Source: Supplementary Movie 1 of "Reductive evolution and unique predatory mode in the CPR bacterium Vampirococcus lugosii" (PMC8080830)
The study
The authors kept microbial mat fragments from a hypersaline lake (Salada de Chiprana, Spain) in laboratory containers of filtered lake water. After about three weeks, anoxygenic photosynthetic bacteria bloomed, many with smaller cells attached. The authors study these small cells by light and electron microscopy and genome sequencing.

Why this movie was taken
To show the two bacteria together in living material. It is light microscopy with a colour camera; no stain or fluorescent marker is mentioned, and there is no experimental treatment. According to the supplement, Halochromatium sp. cells are the bigger, flagellated ones with conspicuous refringent sulfur granules inside; Vampirococcus cells are the small, darker ones attached to their surface (about 0.55 µm wide and 0.22 µm high each). Other objects in the field are not identified. Single panel with overlaid text (species names at the start, a website at the end). No clock or scale bar is visible in the two frames seen; frame interval and playback speed are not stated. Whether it joins several clips or magnifications is unsure.

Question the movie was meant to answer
What do living Halochromatium cells carrying Vampirococcus look like, and how, if at all, do they move?

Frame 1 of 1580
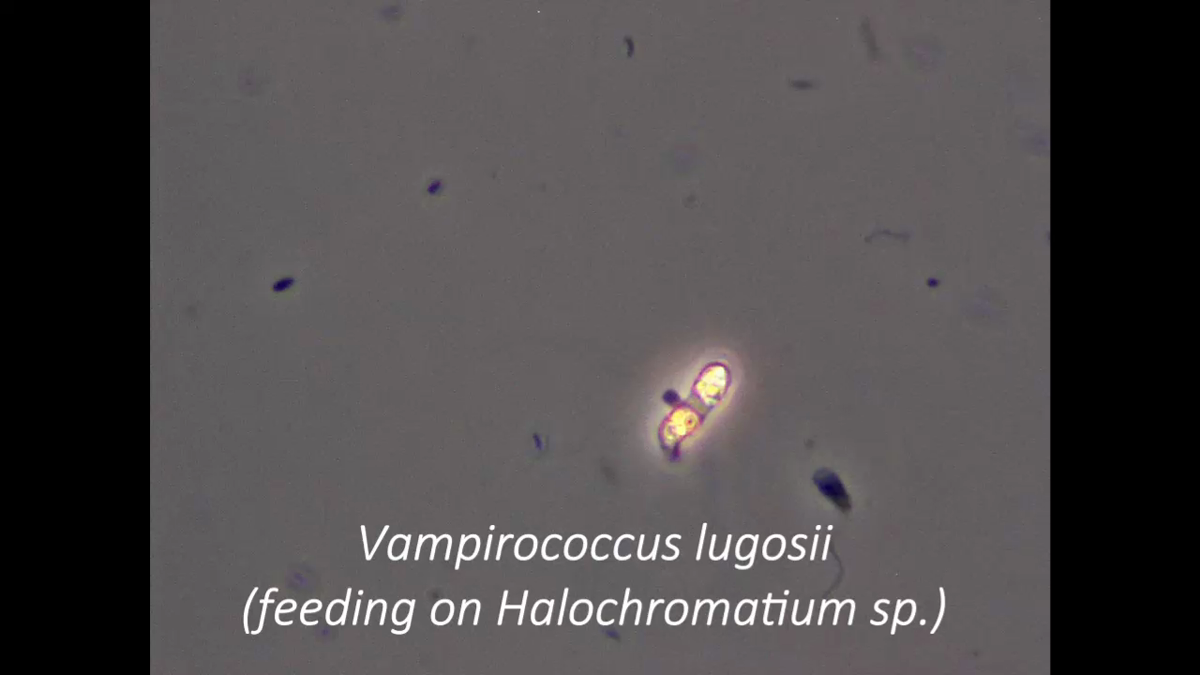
The system is a predator and prey pair of bacteria from a sulfide-rich microbial mat. Halochromatium is a purple sulfur bacterium: it uses light to fix carbon with electrons from reduced sulfur, and stores the elemental sulfur it makes as granules. Vampirococcus belongs to the CPR bacteria, whose small genomes typically lack many biosynthetic pathways, so it probably depends on its host for cell building blocks. The movie asks whether hosts carrying these cells still swim, and how.

Here one host body consists of two lobes packed with strongly refringent sulfur, joined by a paler, granule-poor zone. This is most likely a cell late in division or two daughters still joined, although local loss of cytoplasm could look similar. A small dark, rounded cell sits on the flank near the junction, matching an attached Vampirococcus; a tapered dark body at the free end of the same lobe may be another, or several stacked. The sulfur shows past photosynthetic activity, but granules could outlast the cytoplasm, so they do not prove the host is healthy. The frame supports attachment; the caption's "feeding" is the authors' interpretation. A nearby tapered cell, apparently with a trailing flagellum, is unidentified. Motility cannot be judged yet.

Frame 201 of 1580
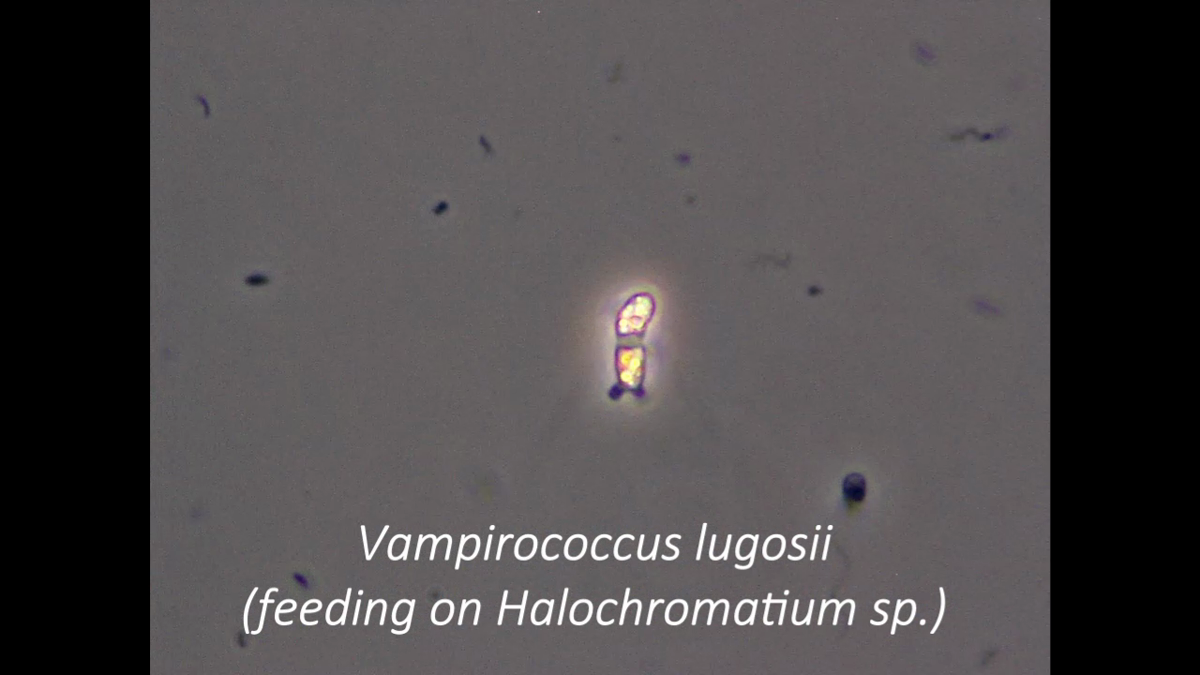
The host pair is still able to move with its attached cells: it travels about two-thirds of a body length and swings its long axis early in the interval, then nearly stalls and only wavers. Nearby free cells move less or drift differently, so bulk flow alone is a poor explanation. Flagellar rotation probably drives it, and faint strands trailing from the infected lobe may be the host's flagellar tuft. No time scale is given, so speed cannot be judged.

The pair also rolls about its axis. The dark cell near the junction passes from one flank to the other, and later fades from view while two rounded cells are already visible side by side at the free end. Rolling, with one cell hidden by the host, explains this better than Vampirococcus crawling, and it means that at least three cells are attached. During the early swing a dark body also sits briefly against the other lobe; it could be another attached cell or a free one passing. End on, the polar cells look round; side on, one projects as a short block.

The lobes now bend at the pale zone, suggesting a flexible joint. That fits two linked daughters, without excluding a partly emptied cell.

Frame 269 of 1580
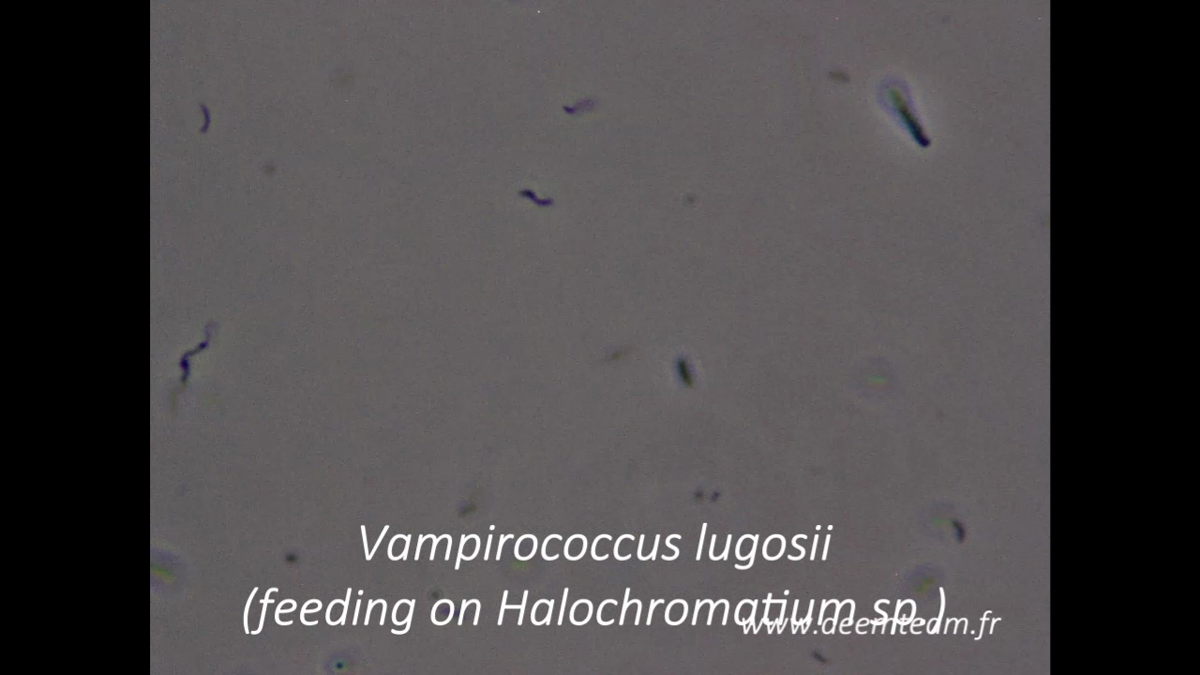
The two linked Halochromatium lobes keep their attached cells while almost stalled. They shift by only one or two tenths of a body length, away from the infected end, while the large dark cell nearby barely moves. This favours weak propulsion over bulk flow, though with so small a step Brownian motion could contribute. The two Vampirococcus cells at the free end come to look more equal, which suggests a slight roll. Two faint strands now splay in a V behind that end, so the trailing strand noted earlier may be part of a spread flagellar tuft. If so, parasites and flagella share a pole, but nothing shows that the attached cells slow the host.

The host then disappears because the microscope is moved to another place: it is drawn out sideways into a long smear while the new surroundings already show through. It neither lysed nor swam away. No cell in the new field shows packed sulfur or a clear Vampirococcus. Curved and helical bacteria make up part of this community, and one helical cell changes its visible shape, by flexing or rotating. A larger tapered cell, tilted through focus, stays nearly still and is unidentified.

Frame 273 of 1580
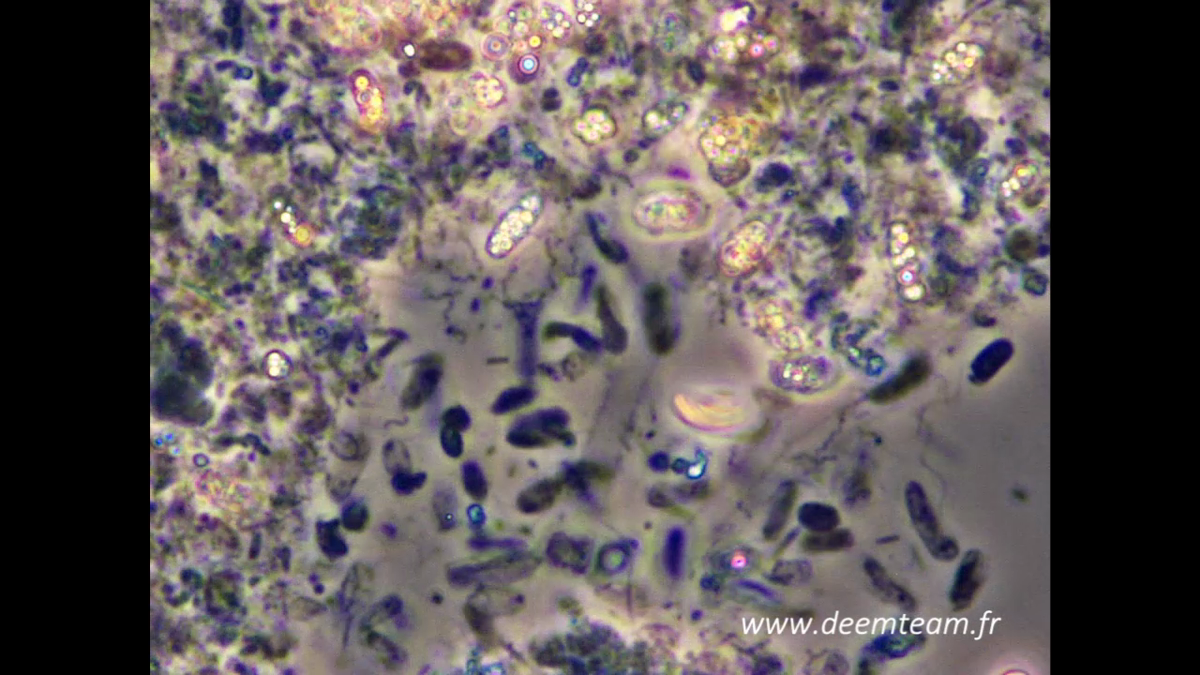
The movie cuts to a third setting, probably a mat fragment, where sulfur-rich purple bacteria sit among and beside densely packed cells and debris. Many hold refringent sulfur granules, so they probably belong to Halochromatium or a close relative, though granules alone cannot settle the genus.

Only one sulfur-laden cell, in the open clearing, clearly moves by its own power: within a few frames its long axis turns and its body is smeared into a crescent, as a cell sweeping round quickly would be. A haloed cell at the mat edge may also turn slightly. The sulfur cells along the edge of the clearing do not move; their granules soften together while dark cells elsewhere sharpen, and a thin free rod fades at the same moment. That is a change of focus, not tumbling, and granules are unlikely to form or dissolve this fast.

The granule-poor dark cells and pale, ghost-like outlines could be other bacteria, dead cells or emptied hosts. A faint dark spot beside the swimming cell might be an attached Vampirococcus, but it is not clear enough yet, so predation cannot be inferred here.

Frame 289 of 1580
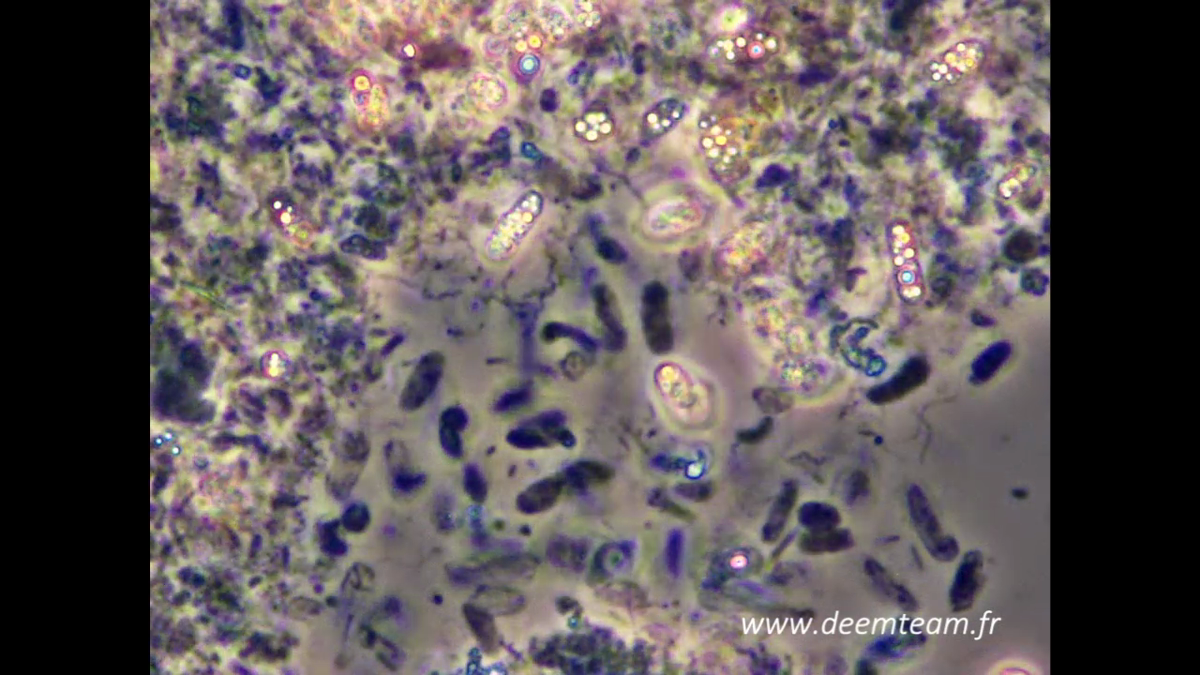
One sulfur-laden cell, probably Halochromatium, is actively circling in the clearing but going nowhere. Its long axis swings from steep to nearly level and back, and its centre goes round a patch about one body length across while the dark cells around it hold their places. Drift cannot explain that. Flagellar rotation with the cell tethered or snagged by its flagella or slime is a likely cause, although tight circling near the glass is possible. The blurred crescent noted earlier is this same cell, smeared by fast motion along its curve.

A small dark, rounded body sits against its inner flank in several orientations. It goes round with the cell, and when the cell is drawn into a crescent the body on the hollow side stays rounder and sharper, as an object nearer the centre of turning would. A chance neighbour would not keep pace, so it is probably an attached Vampirococcus, which means that this infected host is still motile.

A haloed sulfur cell at the mat edge tilts only slightly. The mat's other purple bacteria stay put, and their granules sharpen mainly through refocusing, not sulfur metabolism.

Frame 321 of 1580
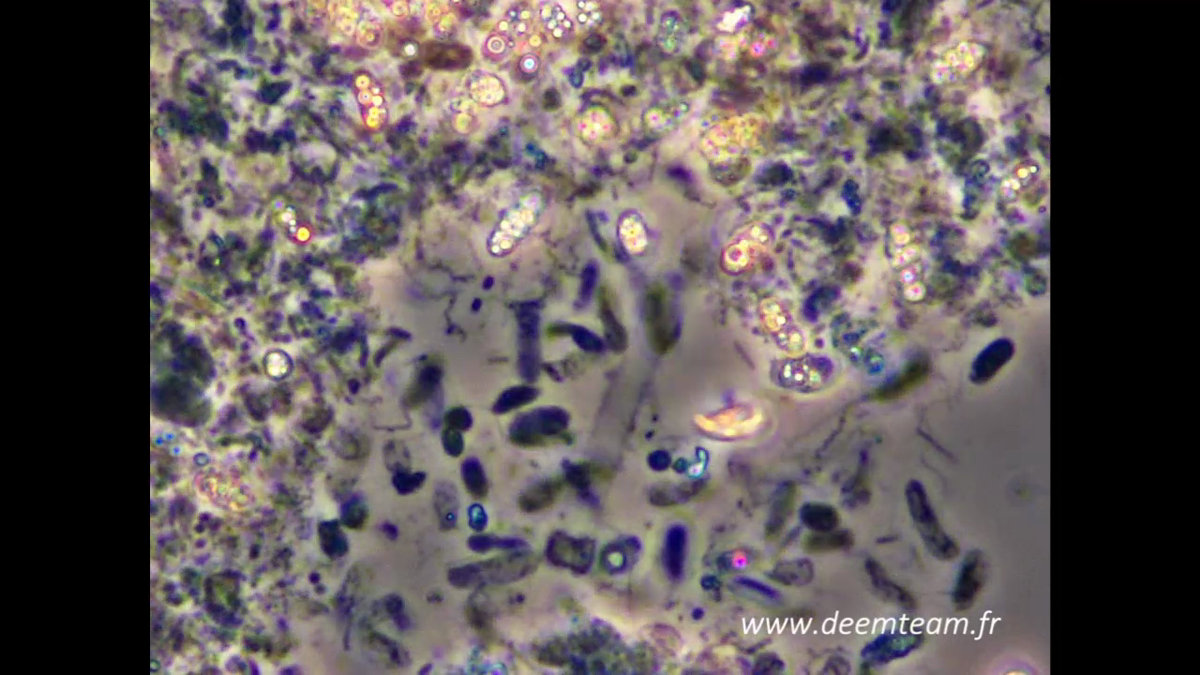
The sulfur-laden cell in the clearing, probably Halochromatium, keeps its flagellar motor running but makes no net headway. It alternates between steep and nearly level poses because it is being carried round a loop about one body length across: its centre passes from one side of the clearing to the other and back rather than pivoting on one fixed end. A tether or snag that lets it circle fits this, though hydrodynamic trapping near the glass remains possible. The crescent is that cell smeared along its curved path, not a changed shape.

The dark body beside it keeps to the flank that faces the middle of the loop and is seen again in the sharper steep poses. It therefore travels with the cell, which strengthens the case for an attached Vampirococcus, although in the blurred poses it cannot be made out.

The haloed cell at the mat edge also swings upright and shifts slightly before the microscope is refocused, so it is more mobile than I noted earlier. Granule-filled cells that then sharpen beside the clearing were already there; refocusing, not sulfur deposition, reveals them.

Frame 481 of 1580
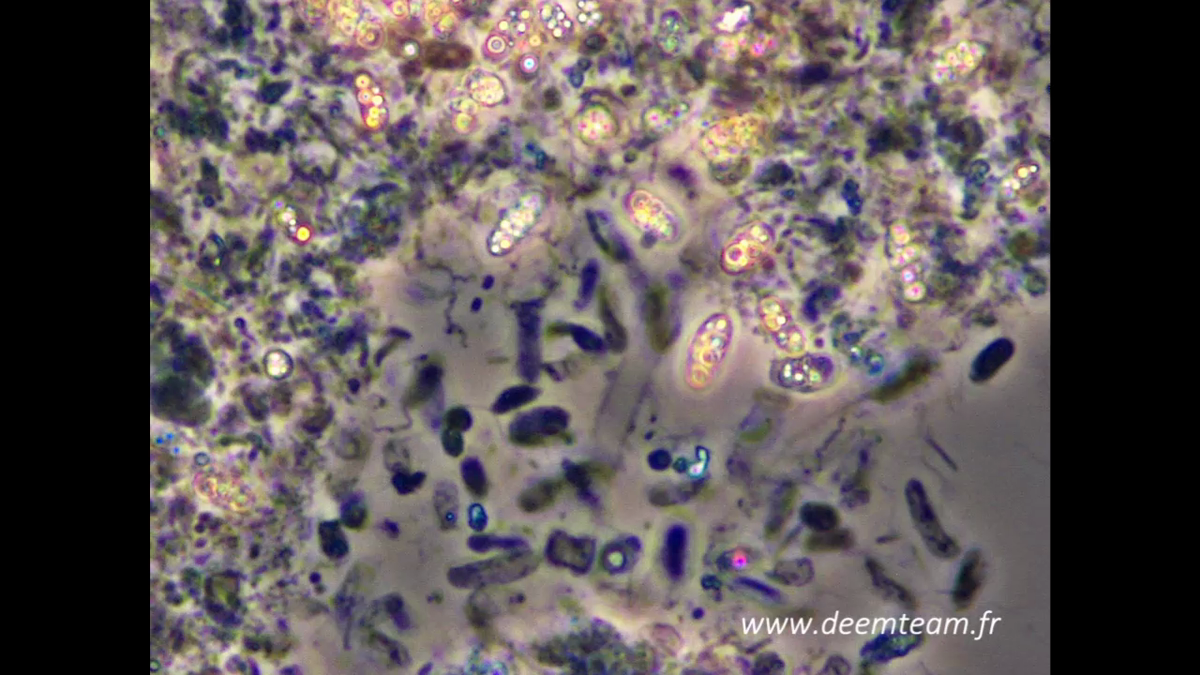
Two sulfur-laden cells, probably Halochromatium, keep turning while the packed mat around them stays put, so local flagellar activity explains this better than flow. The cell in the clearing goes on circling within about one body length, and the loop itself slowly shifts within the clearing, so a loose tether or circling against a surface fits better than a tight pivot. It resolves repeatedly as a full, granule-packed oval, so the crescents were motion blur, not collapse.

This host carries an attached Vampirococcus with good probability. A dark, round body, clearly separate from the sulfur-filled outline, sits against its flank again and again, below the cell on one side of the loop, above or beside it on others, and almost always facing the middle. It is hidden in some poses, including the last, as a cell carried behind or under the host would be.

The haloed cell at the mat edge is a second candidate. It swings through upright, nearly level and both oblique poses, and a small dark, rounded body recurs against its flank, clearest at the end. A nearby particle uncovered at intervals is not excluded. If both bodies are Vampirococcus, two infected hosts here remain motile.

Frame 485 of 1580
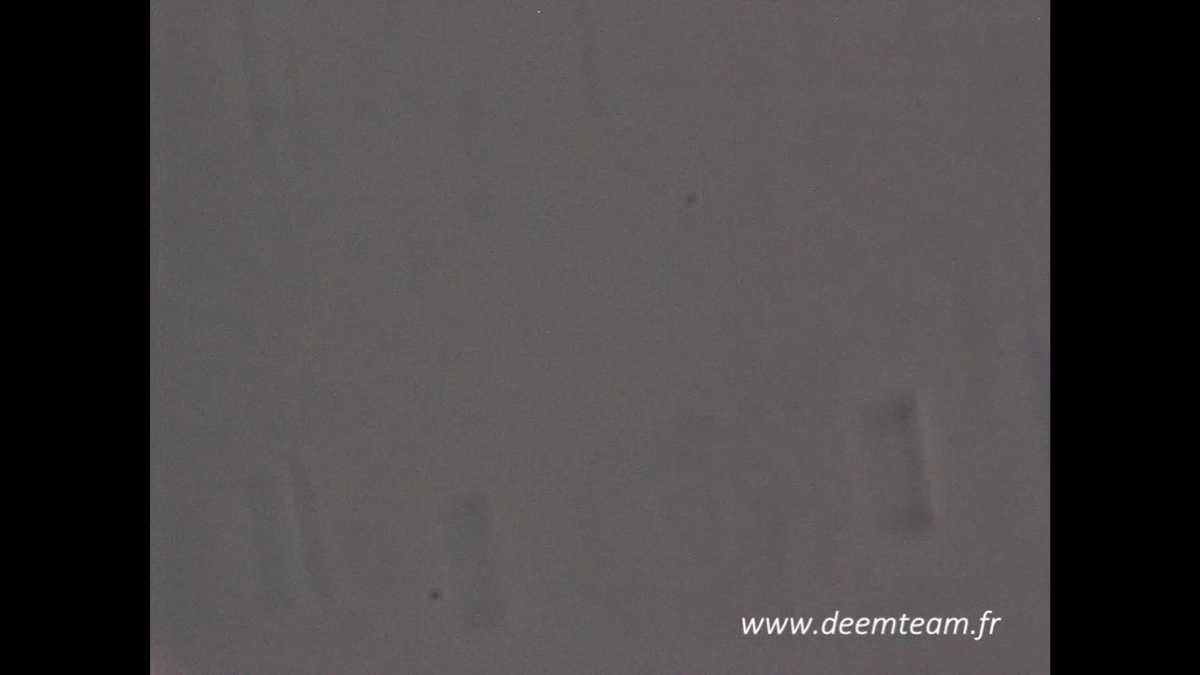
Nothing here can be read as a response of the mat community. The movie cuts to a new, almost empty field, so the purple bacteria neither dispersed nor lysed, and whether the haloed sulfur cell carried an attached Vampirococcus remains open.

The new setting is probably open liquid with few cells in it. The only candidates are several faint, parallel-sided shadows of similar length and tilt. Rods lying side by side could look like this, but so close a match more likely means that out-of-focus cells were smeared by one shared movement, such as flow or the stage being moved; independent flagellar swimming should send cells in different directions. Two tiny dark specks are not smeared, so they are probably dirt in the optics rather than free Vampirococcus.

No sulfur granules, flagella or attached cells can be resolved, so neither host identity nor motility can be judged here yet.

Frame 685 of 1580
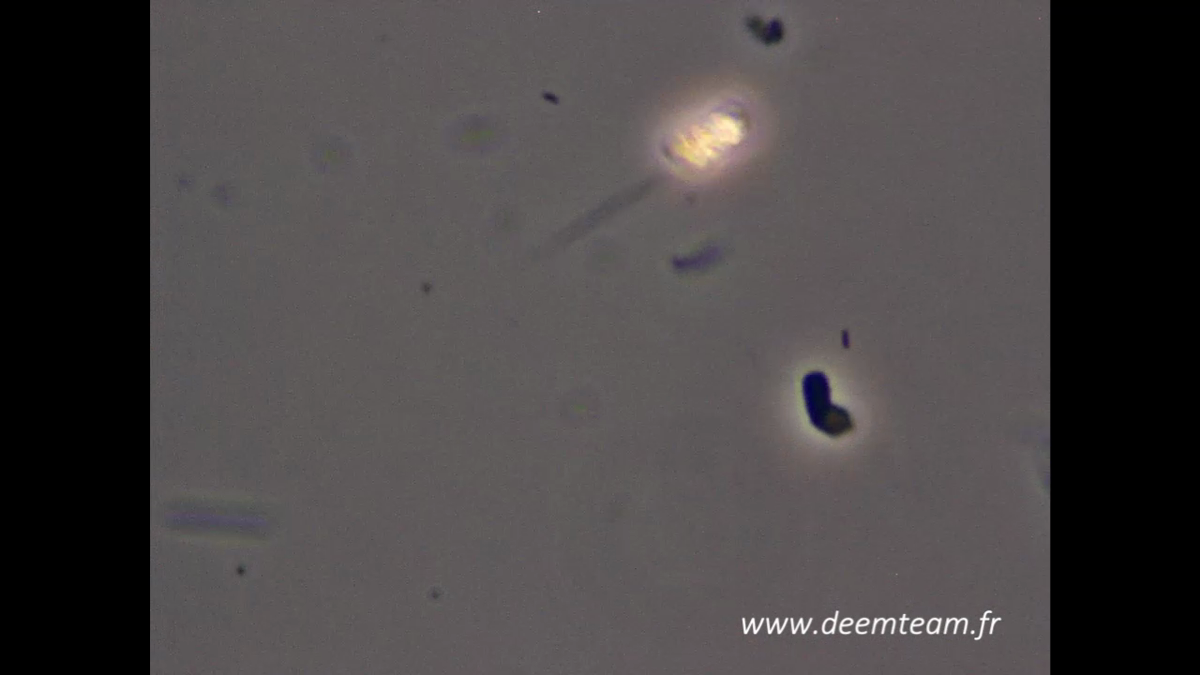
A sulfur-laden purple bacterium, probably Halochromatium, is now swimming freely, pushed by a flagellar tuft at its rear pole, and it appears to carry a Vampirococcus there. Measured against neighbouring cells, it covers more than six body lengths on its first crossing. The microscope is then moved ahead, and a sulfur cell with the same build, tuft and dark body comes into view and swims on for several more lengths, so it is probably the same individual. The tuft trails opposite to travel even as the heading changes, and the neighbours barely move relative to one another, so this is propulsion, not flow.

The tuft looks like a smooth, tapering streak, probably because its filaments are bundled and rotating fast. By contrast, a dark, granule-poor cell with a clearly wavy flagellum makes almost no progress, so its motor is probably slow or stopped; it is unidentified.

A small dark, rounded body repeatedly projects beyond the swimmer's outline beside the base of the tuft, first on one flank and then on the other, while the long axis swings from side to side. Rolling against the rotating flagella would do both. An attached cell explains a projecting body better than granule-free cytoplasm. Load and flagella can therefore share a pole without stopping the host. The momentarily stretched granules are stage-movement smear.

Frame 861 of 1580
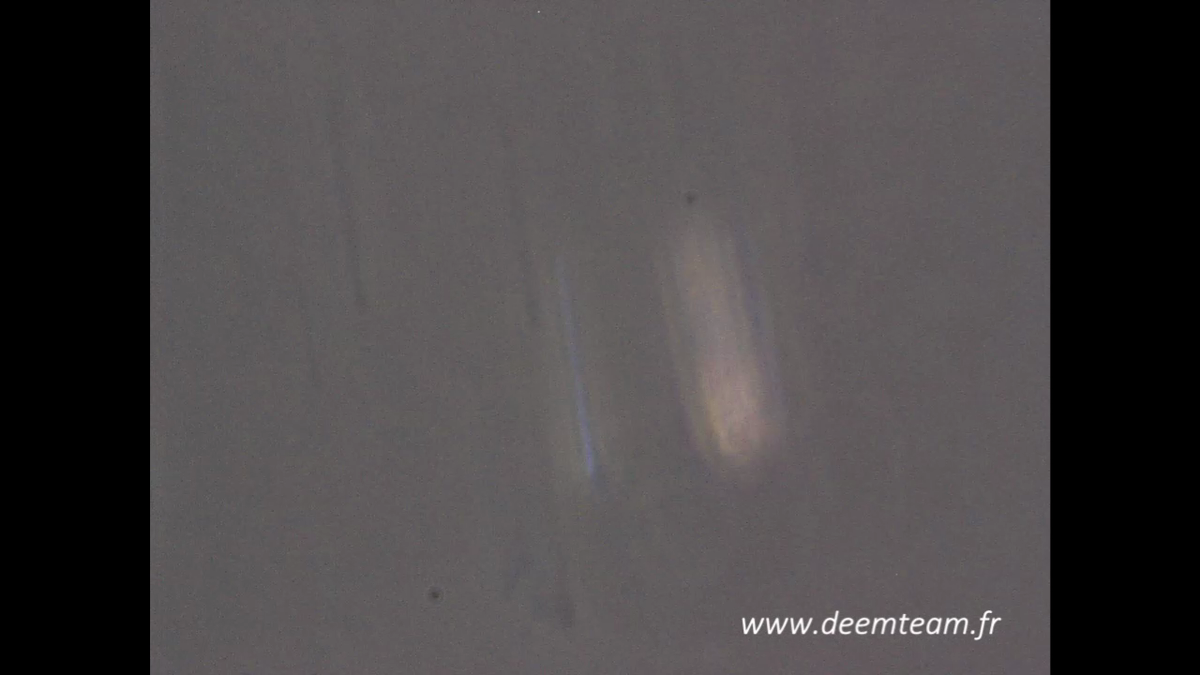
A second kind of loaded swimmer appears: a sulfur-laden host, probably Halochromatium, with a larger presumed load of Vampirococcus on one pole. The earlier swimmer first leaves view with its tuft trailing. The field then changes, and this shorter host, with its load at the other end from its flagella, is probably a different individual.

It first backs away for about one and a half body lengths with the dark load trailing. It then reverses and travels about seven lengths with the load in front, while neighbouring bacteria hold their places, so it is propelling itself in both directions. Other bacteria with a polar tuft switch between pushing and pulling (PMC5711944); a switch of that kind is probable here, but the tuft was not resolved during the backward run. The load stays on the same pole through reversal and turns, so a chance neighbour is excluded. It projects beyond the sulfur-filled body and looks large for one Vampirococcus, so it may be a stack or cluster.

A faint flagellar strand later trails from the pole opposite the load, so attachment need not share the flagellar pole, as it did in the earlier swimmer. Attachment evidently does not abolish motility, though any slowing cannot be judged without an uninfected comparison. The final streaks are stage-movement smear, not cell elongation or lysis.

